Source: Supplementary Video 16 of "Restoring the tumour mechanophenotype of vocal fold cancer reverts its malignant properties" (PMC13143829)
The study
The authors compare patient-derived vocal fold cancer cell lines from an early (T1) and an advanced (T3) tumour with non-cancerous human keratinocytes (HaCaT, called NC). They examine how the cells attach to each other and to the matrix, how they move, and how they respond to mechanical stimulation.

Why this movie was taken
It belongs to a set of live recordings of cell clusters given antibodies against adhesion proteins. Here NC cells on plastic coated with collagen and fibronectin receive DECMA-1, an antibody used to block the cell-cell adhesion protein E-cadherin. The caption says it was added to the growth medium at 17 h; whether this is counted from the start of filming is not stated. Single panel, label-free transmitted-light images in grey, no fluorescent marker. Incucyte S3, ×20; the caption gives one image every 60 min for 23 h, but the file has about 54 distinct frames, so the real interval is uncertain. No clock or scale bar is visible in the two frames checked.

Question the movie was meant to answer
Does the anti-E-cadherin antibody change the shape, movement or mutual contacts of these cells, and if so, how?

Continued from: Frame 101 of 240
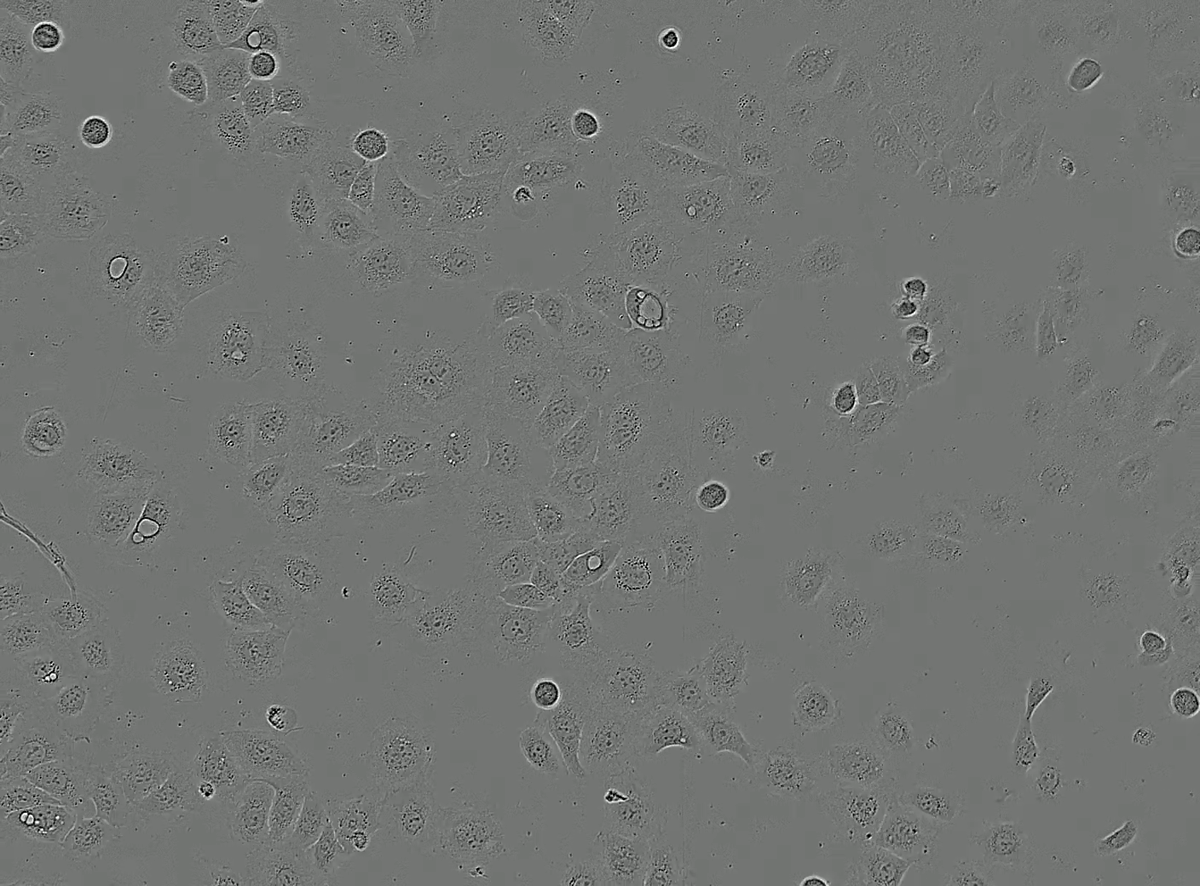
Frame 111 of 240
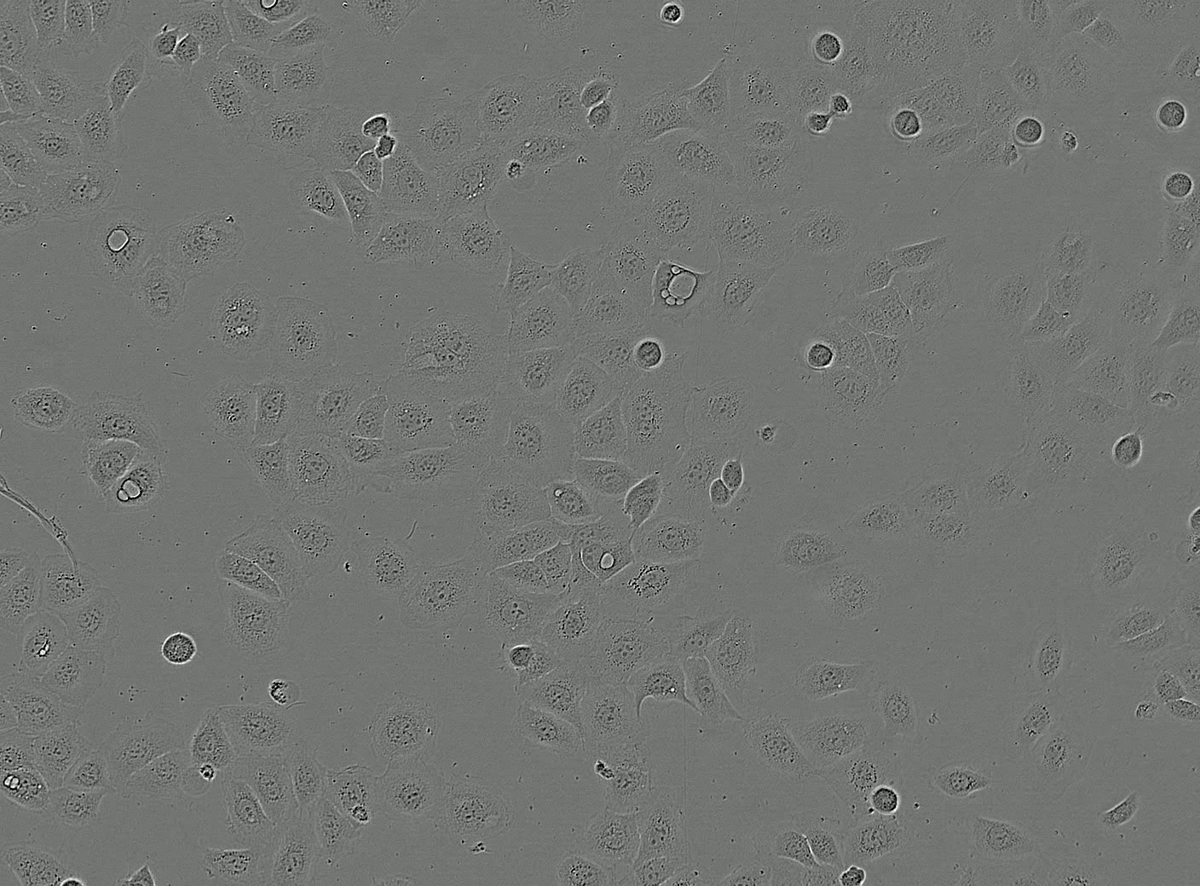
The keratinocytes carry another wave of divisions through to cytokinesis while the island stays joined. The sphere on the right flank of the central cluster is now two smooth ovals pressed together. Two rounded cells above the cluster have likewise become doublets, one still seated on its flat neighbours, which supports the earlier reading of these spheres as mitotic. To the right, the end-to-end doublets have respread into small adjoining cells, so integrin attachment and contact both recover after division. New spheres, including one inside the central cluster, probably mark further entry.

Central borders look sharper again around polygonal cells. The earlier fading was therefore reversible, better explained by changing cell height or tension (or focus) than by lasting E-cadherin loss. The vacuolated cell has turned from round to angular with concave edges, apparently pulled at its corners, so it is probably still attached and not dying.

Successive images are about an hour apart, so a sphere becomes a doublet, and a doublet respreads, in roughly an hour each. Scattering is still absent.

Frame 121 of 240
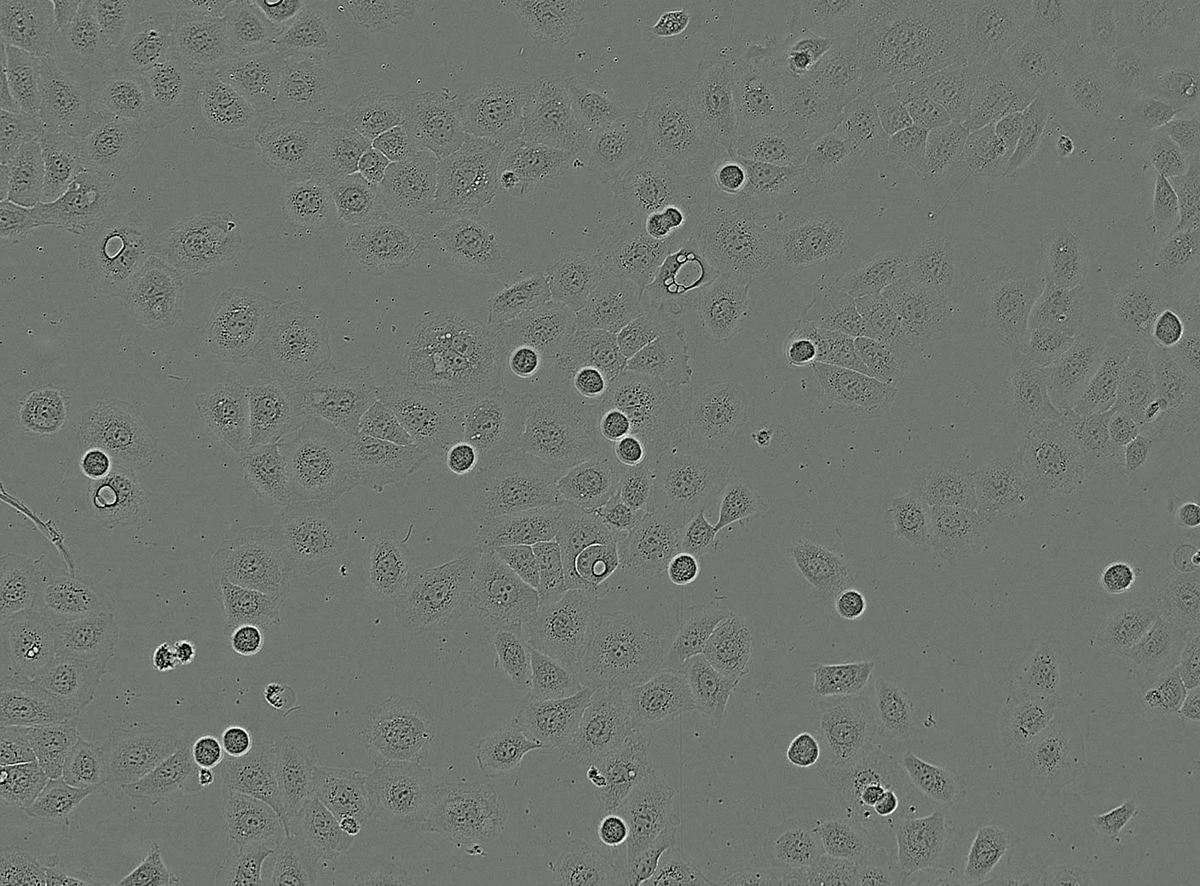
The keratinocytes enter mitosis in greater numbers, especially in the central cluster, where several flat cells are replaced by smooth refractile spheres. In other work, mitotic cells shrink their integrin adhesions and stiffen their actomyosin cortex to round up. Antibody-driven detachment could look similar, but it is less likely because earlier spheres in the upper right have given way to small adjoining cells with sharp borders. At the lower left, one sphere is now a knobbly pair, probably blebbing daughters.

The ovals on the cluster's right flank have respread into two tapered cells joined by a narrow neck, so the daughters probably crawl apart while still attached. Below them, the arched cell has lost its concave free edge, suggesting its tension eased as it broadened or moved.

The multivacuolated cell is now star-shaped, pulled toward neighbouring contacts. Lower in the cluster, a round, vacuole-bearing body sits within a crescent-shaped cell, possibly engulfment or overlap.

Most borders persist, so the gaps around rounded cells do not amount to scattering.

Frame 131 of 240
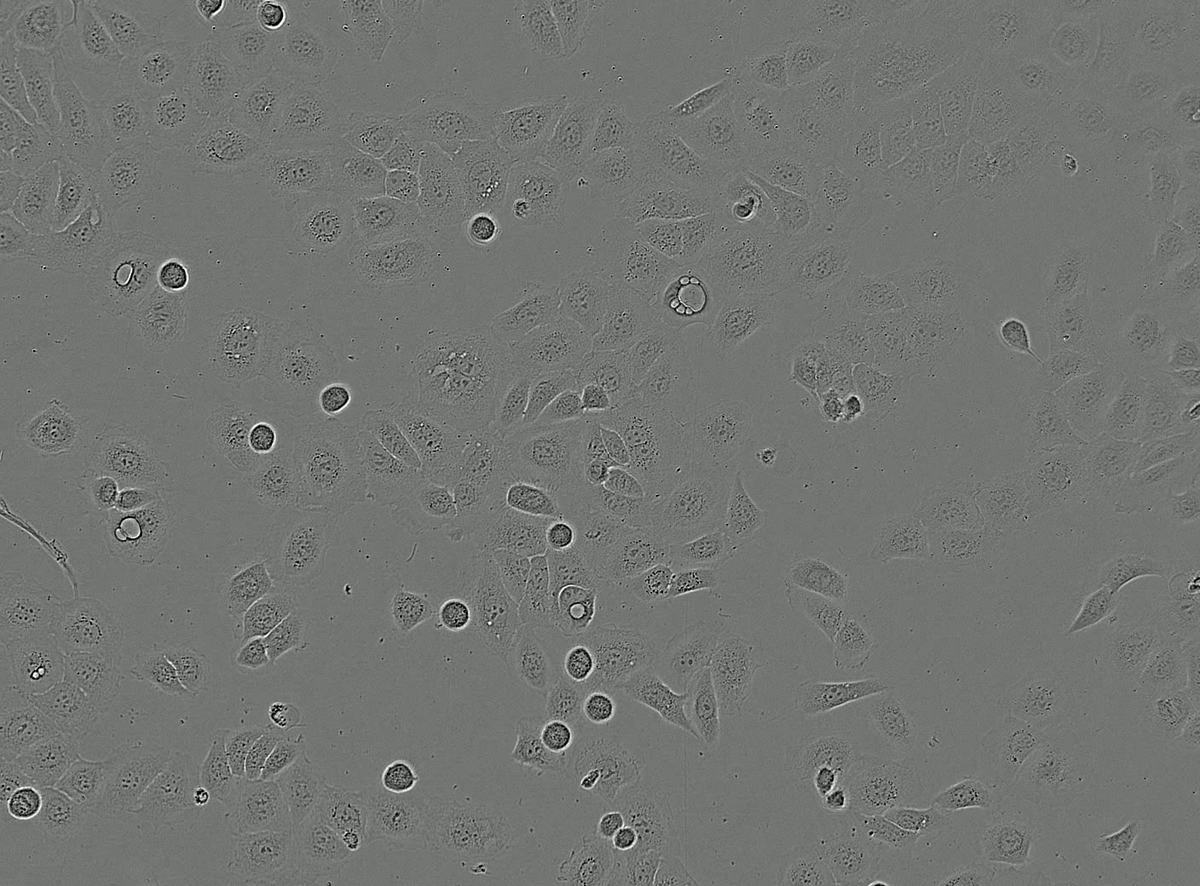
The keratinocytes carry many of the last mitotic spheres through division, and the daughters fit in as adhering neighbours. In the central cluster, four spheres are replaced by groups of small cells with sharp shared borders. At the lower left, two spheres give way to four cells packed flank to flank, and the knobbly pair nearby has flattened into two adjoining cells, so its blebbing was post-mitotic. Paired daughters thus spread on the matrix and keep or form cell contacts, as working adhesion would allow, though desmosomes may contribute.

Fresh spheres along the cluster's lower side replace flat cells, probably another round of mitotic entry.

The multivacuolated cell has lost its pulled corners and is rounder again, small vacuoles ringing one large clear vacuole that pushes the cytoplasm aside, with a thin lamella around it. It probably released peripheral attachments; stress or an engulfed cell remain possible. The vacuole-bearing body below still sits in its crescent-shaped partner, making brief overlap less likely and engulfment more plausible.

No scattering is evident, but at about 13 h the antibody is not yet due, so this is normal cohesion and says nothing about resistance to DECMA-1.

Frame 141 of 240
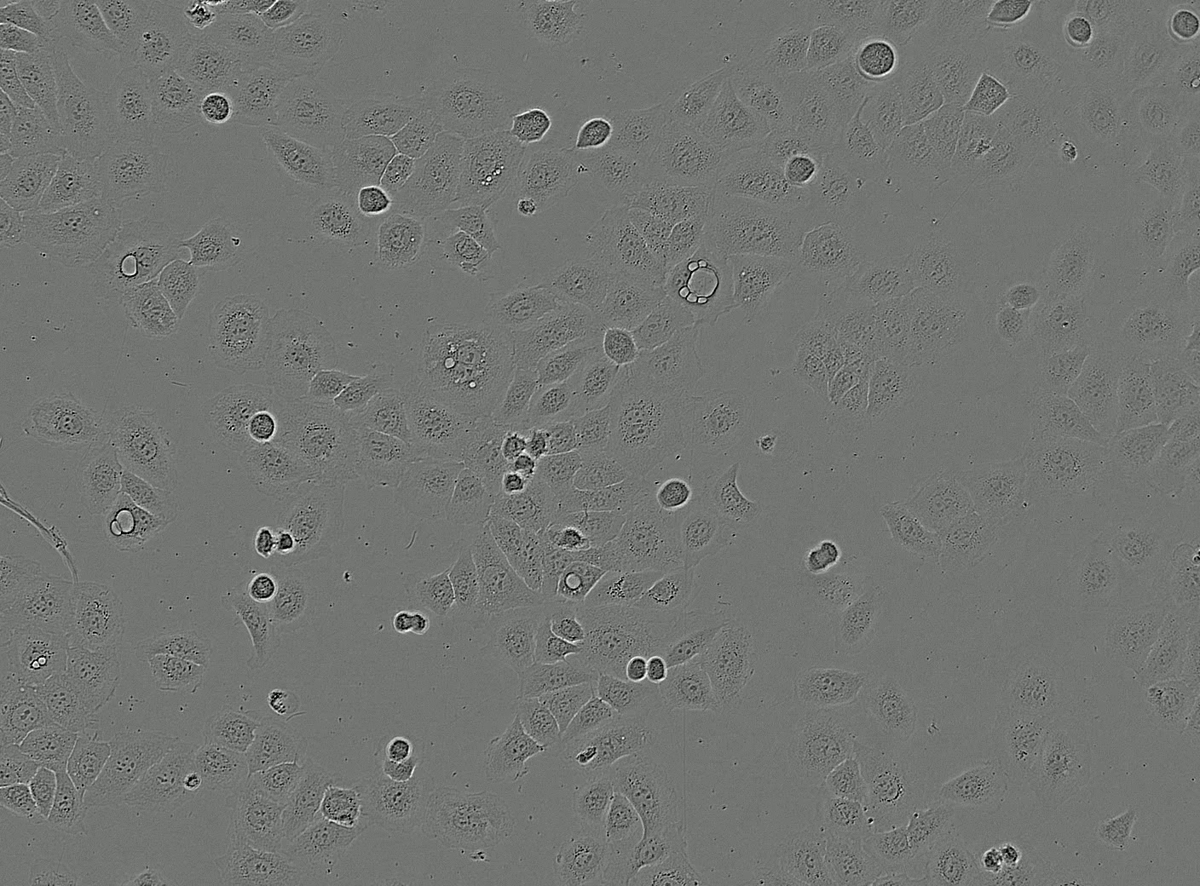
The keratinocytes carry most of the last mitotic spheres through division, and their daughters rejoin neighbours. Along the cluster's lower side, spheres give way to small polygonal cells with sharp shared borders. Left of the cluster, one sphere is replaced by two flat adjoining cells, while its formerly flat neighbour has apparently rounded and is now pinched at the waist, probably by an actomyosin ring in cytokinesis. A sphere farther down now has a partner flattening ahead of it, so sister cells can regain matrix grip at different rates.

In the central cluster, four small knobbly cells appear where flat cells lay, probably blebbing daughters of two neighbours, although death is possible. New spheres toward the upper right suggest further mitotic entry.

The multivacuolated cell has spread again, so its rounding was reversible. The crescent-shaped partner and its vacuole-bearing body now look like one angular cell with a single vacuole, which weakens my engulfment reading.

Scattering is still absent.

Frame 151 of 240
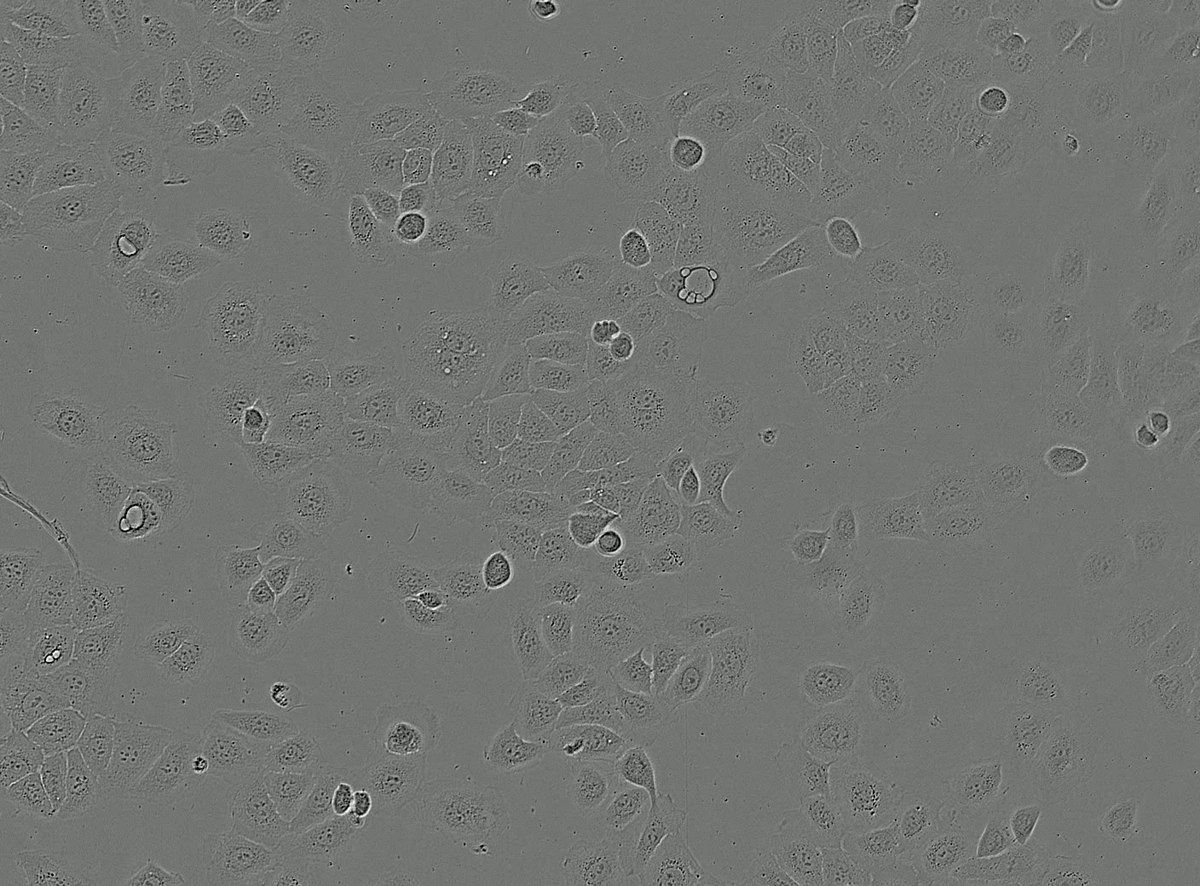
The keratinocytes restore the sheet after the latest divisions, and the daughters stay within it. In the central cluster, flat polygonal cells with sharp shared borders replace the four knobbly cells, so these were most likely blebbing daughters, not dying cells. Nearby, one sphere has become a knobbly pair in its turn, while another has given way to two tapered cells lying flank to flank. Most of the doublets left of and below the cluster have flattened into small angular cells touching their neighbours. Daughters therefore regain integrin-based spreading and close contact, probably as cortical tension falls and lamellae extend. Fresh spheres above and right of the cluster suggest more mitotic entry.

The multivacuolated cell is drawn out at its corners again, consistent with renewed attachment.

Contacts become more numerous as density rises, and no scattering appears. This is the 16th hourly image, so DECMA-1 at 17 h should not yet be present: cells dividing into a cohesive, polygonal sheet are the untreated state of this same culture.

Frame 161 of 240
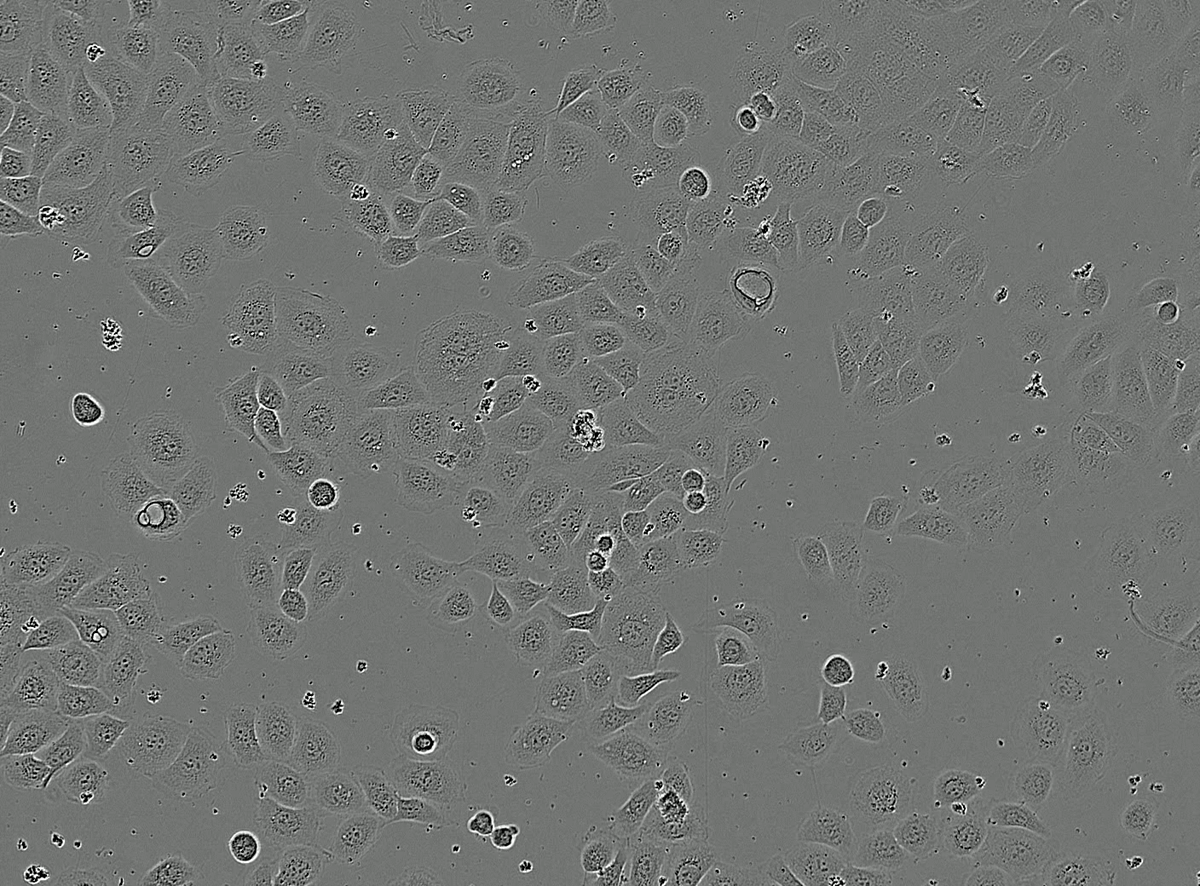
The keratinocytes pull back from one another within the hour, the first culture-wide change that could reflect E-cadherin blockade. In the central cluster, cells that shared thin, straight borders now have more convex outlines, with gaps opening between several neighbours. DECMA-1 would weaken cadherin binding while integrins still hold the cells down, so cortical tension could round each cell without detaching it. The islands persist and many flanks still touch, perhaps through desmosomes or residual E-cadherin, so this is loosening, not scattering.

Granular clumps have appeared together on cells and on bare matrix, and the loose fibre at the left has gone. This is the 17th hourly image, so both almost certainly mark the antibody addition. The study's T1 and T3 cultures gain the same clumps and open their borders at this same image, whereas NC cells given integrin antibodies gain no clumps and draw into tighter islands. Medium handling alone therefore does not account well for the gaps, and the clumps probably came with the DECMA-1 preparation. Outlines also sharpen in that integrin culture, so part of the darker edging is optical.

Division apparently continues: the knobbly central pair has given way to flat cells, and new spheres appear elsewhere. The multivacuolated cell is round again, now around one large vacuole.

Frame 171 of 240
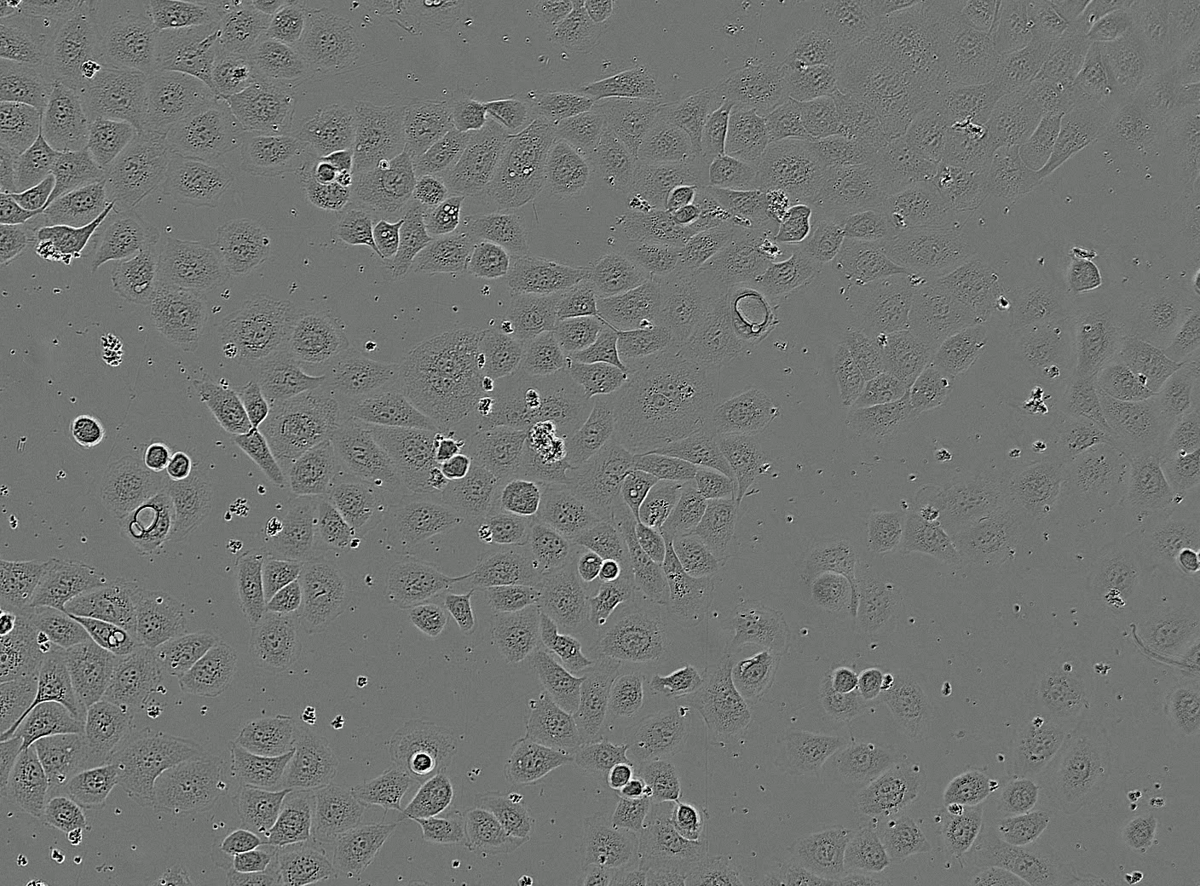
The keratinocytes loosen unevenly but do not scatter. In the central cluster, many cells flatten again, their outlines fainter and some gaps closed, so part of the earlier rounding was reversible. That part may be a brief response to handling or to antibody binding, or a focus change.

Other contacts shrink. Left of the cluster, three cells that lay flank to flank narrow into tapered bodies joined at one point, and the small packed cells above the cluster are partly rearranged, some now with concave, pulled edges. With DECMA-1 now probably present for up to about an hour or two, fewer cadherin bonds could let tension peel borders back to such points, with desmosomes or remaining E-cadherin holding; ordinary rearrangement could look similar. At the upper left, one cell pulls into an angular body with a long tapered process reaching its neighbours and a granular clump stuck to its edge. The clump gives it a knobbly look, but the cell itself is smooth and stretched, so tension is likelier than death.

Division continues: the sphere to the lower right is now a doublet, another doublet appears beside the large-vacuole cell at the left, and small adjoining cells replace a sphere at the lower left. Mitosis and daughter contact therefore persist.

